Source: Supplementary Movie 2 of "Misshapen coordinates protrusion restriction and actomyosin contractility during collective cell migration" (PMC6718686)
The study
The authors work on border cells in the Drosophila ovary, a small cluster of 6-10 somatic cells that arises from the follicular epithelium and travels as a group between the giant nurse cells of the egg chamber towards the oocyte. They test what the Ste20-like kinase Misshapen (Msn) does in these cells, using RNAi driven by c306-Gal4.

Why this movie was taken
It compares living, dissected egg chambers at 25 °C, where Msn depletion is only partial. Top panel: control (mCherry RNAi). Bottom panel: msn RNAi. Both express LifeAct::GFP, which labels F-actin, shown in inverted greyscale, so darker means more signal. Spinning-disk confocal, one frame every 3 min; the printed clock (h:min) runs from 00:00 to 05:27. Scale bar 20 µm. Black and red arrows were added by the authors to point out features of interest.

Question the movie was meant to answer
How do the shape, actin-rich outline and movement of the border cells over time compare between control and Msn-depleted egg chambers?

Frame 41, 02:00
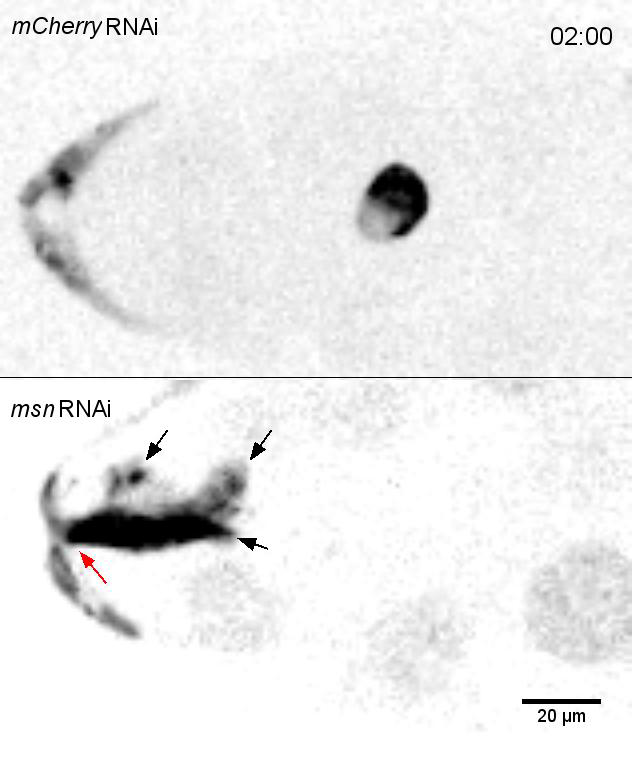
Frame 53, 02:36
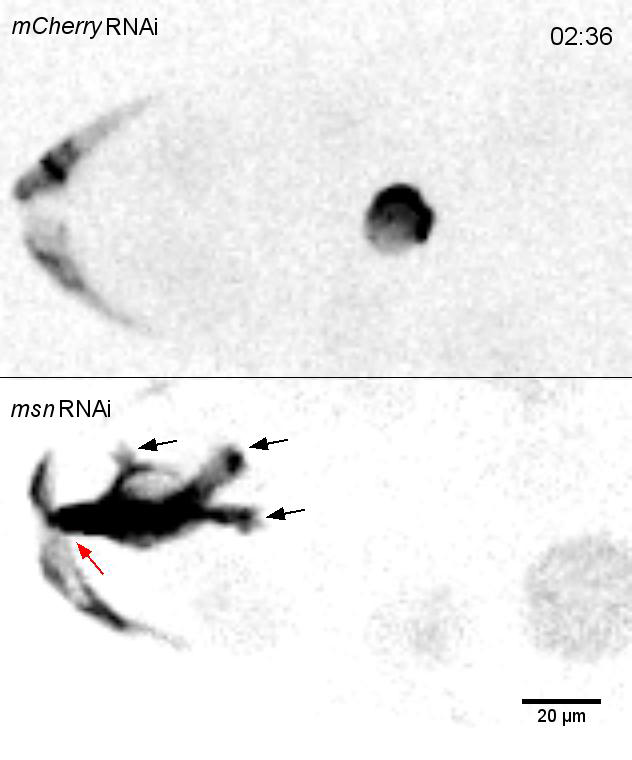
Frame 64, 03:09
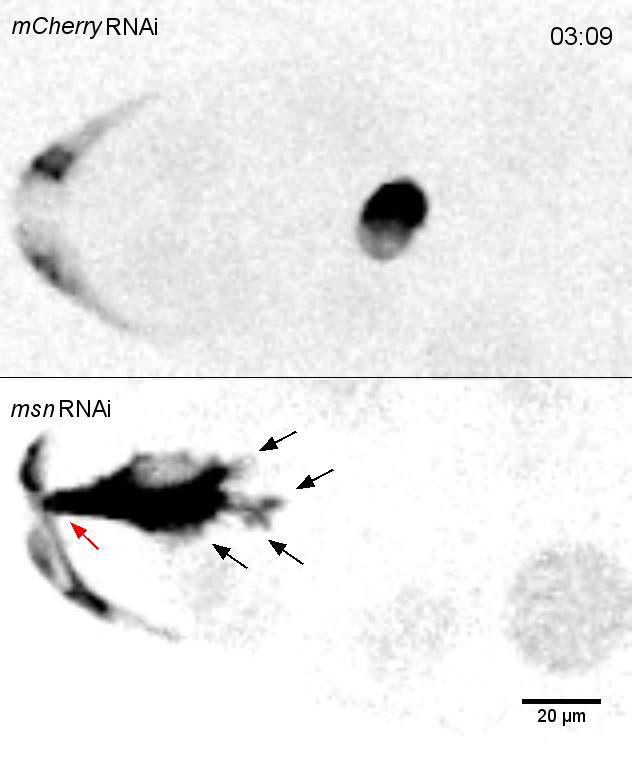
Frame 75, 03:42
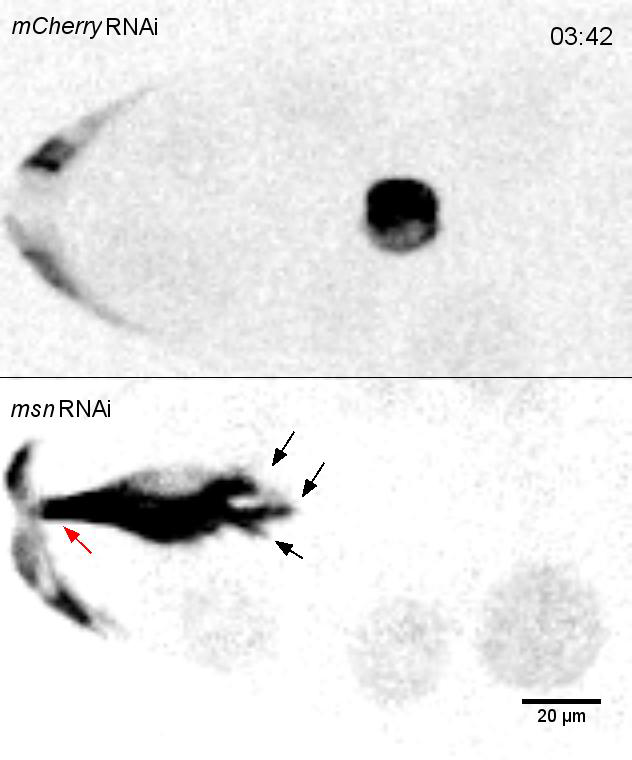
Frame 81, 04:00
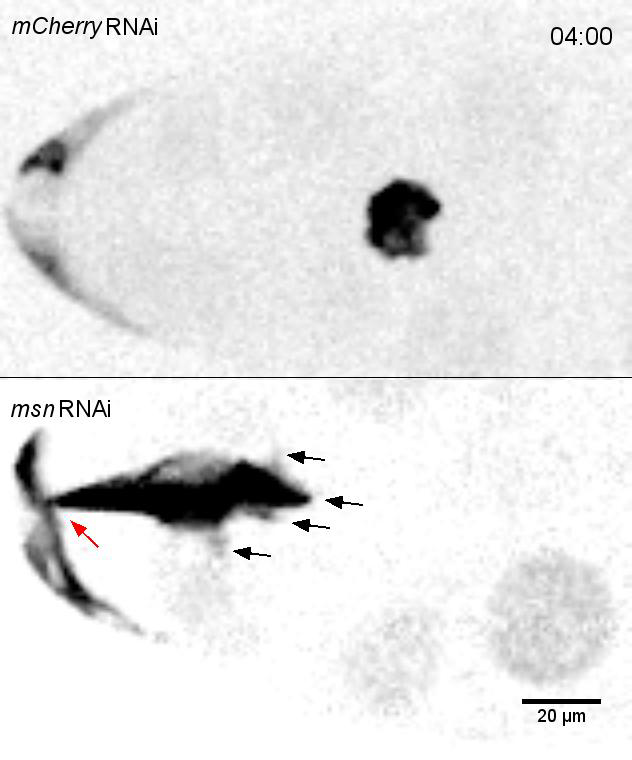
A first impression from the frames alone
Most of the mass leaves the rear, and only the last narrow attachment fails to release. Frames: at 01:42 to 02:00 the mass is a thick spindle right up to the epithelium. By 03:42 it is a long taper, and by 05:09 to 05:27 most of the dense signal lies in the front half, behind which the tail is thread-like. The tail keeps thinning after about 04:27, although the front gains nothing measurable. Inference: cell bodies or cytoplasm still move forward out of the rear, so bulk rear retraction is partly intact and the defect may be confined to severing the last adhesion. That is narrower than a general failure to contract. Alternative: passive stretching or one left-behind cell being drawn out.

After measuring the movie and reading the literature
Stuck cell cluster slowly empties its tethered rear
In one fly egg chamber with reduced Misshapen kinase, a border-cell cluster stayed tied to the tissue it came from while most of its visible outline crept forward and its rear narrowed to a thin tail; whether cutting that last tie is the only step that fails was not tested.

The tests that would decide the first reader's claim could not be run: no nuclear or membrane marker, no volume, no cut tail, and one measurable msn RNAi cluster. What follows is a confirmed shape change with an untested cause.

Border cells must leave the follicular epithelium before migrating. The control cluster leaves without a visible tail, its centroid moving about 41 µm in 48 min. The Msn-depleted cluster stays anchored to the end of the 5.5 h movie.

Measured from the anchor, the outline's centroid moves from 22 µm at 02:00 to 42 µm at 05:27. Area within 20 µm of the anchor falls from 126 to 38 µm2, and the tail 10 µm out narrows from 7.5 to 2.4 µm. The course is not simple. The rear first thickens slightly, and total area doubles before 04:09, so early shift mixes movement with new, brighter or newly in-focus material. That phase is mostly elongation. After 04:09 the tip gains 3.6 µm but the centroid 6.3 µm at constant area, which uniform stretching does not explain. Edges soften after frame 94, so focus may exaggerate the end, but thinning is clear earlier with sharp edges. The display is clipped, so only shape can be read; in Fig. 2d the tail is still dark with actin.

Of three other movies, one repeats the pattern in a related genotype: Movie 5, msn RNAi + MoeT556D, still attached, base width down about fourfold, although its signal also halves. Movie 6, with RokCAT, draws out a strand, rounds up, separates and leaves the strand behind. Movie 1 was unusable and its raw numbers are mixed.

The interpretation is partly supported. The rear is not frozen. But the centroid moves roughly nine times slower than the control's, the cluster never rounds up, and the paper finds lower retraction velocity around the whole periphery. A severing-only defect would not predict that. The more economical account is front traction on a weakly contractile, anchored rear, with a follower process left as tether. One cell or several, with or without a nucleus, cannot be told.

The source paper, the nearest work opened, already says Msn acts in the 'final step' of detachment, prints stills of this taper and blames contractility. Its Supplementary_info PDF and Figs 1 and 4 were not opened. What is left as new is a thinning and forward-shift time course in one cluster. It is a modest refinement, worth a nuclear marker and a laser cut, not a new mechanism.

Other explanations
1. Severing-specific defect with intact rear retraction (first reader), about 12%. For: bulk moves while the anchor holds. Against: about ninefold slower centroid than control, no rounding, global fall in retraction velocity. Decisive test (cutting the tail) not available.
2. One left-behind cell drawn out while the others move, about 35%, overlapping with the best explanation. For: narrow single tail, constant late area. Against: nothing decisive; LifeAct shows neither nuclei nor cell borders here.
3. Purely passive uniform stretching throughout, about 12%. For: frames 41-84 the tip goes from 42 to 63 µm while the ratio changes only 0.52 to 0.57, so this phase is mostly elongation. Against: frames 84-110, ratio 0.57 to 0.63 with the tip nearly stalled.
4. Thinning by leaving focus as the whole cause, about 10%. For: Methods describe analysis of single planes chosen from three; chamber shifts after frame 94; edges soften. Against: thinning is clear at frames 66-90 with sharp edges, tail core stays grey 0-1, total area does not fall.
5. Clipping or bleaching. Against: same centroid at three thresholds; trend recurs in Movie 5, where the saturated fraction falls from 0.25 to 0.01. For: Movie 5's total signal halves.

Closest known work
Nearest, opened: PMC6718686 (the source). Same: the phenotype, the 'final step of detachment' wording, stills of the taper, the contractility explanation. Left as new: only the anchor-corrected forward shift and the tail-thinning time course, in one cluster. PMC9519887 (opened by keyword only): live imaging of border-cell delamination mutants; its Methods mention stretched cells linking border-cell clusters, but the passages seen do not describe rear thinning or an anchored tail. PMC7200163 (Pp1, cohesion and contractility) and PMC8547955 (Fascin limits Myosin): abstract openings only, not opened; same tissue and myosin theme, different outcome. Unverified lead from memory: Par-1/myosin phosphatase work on border-cell detachment with long rear attachments; two searches did not return it.

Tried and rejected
Actin density along the tail in the main movie: rejected, core clipped to black. Movie 1 msn panel: rejected, overlays cover 29-65% of the mask. Its uncorrected numbers are mixed: rear edge 41.7 to 53.9 µm and centroid 52.3 to 75.4 µm (frames 35-87), but then centroid back to 70.8 and tip from 98.1 (frame 71) down to 86.7 µm (99), while the left image edge of the signal moved about 16 px too. This neither supports nor refutes the claim and shows that tips can retract in another msn cluster. Movie 5 widths in a check printed in pixels (one scale factor missing), so only fold changes are used; no scale bar was detected there. Automated break-up tracking in Movie 6 depended on morphological opening, so only the visual sequence is used. Literature: 7 searches found no paper reporting this tail-thinning measurement; coverage is limited to open titles and abstracts.

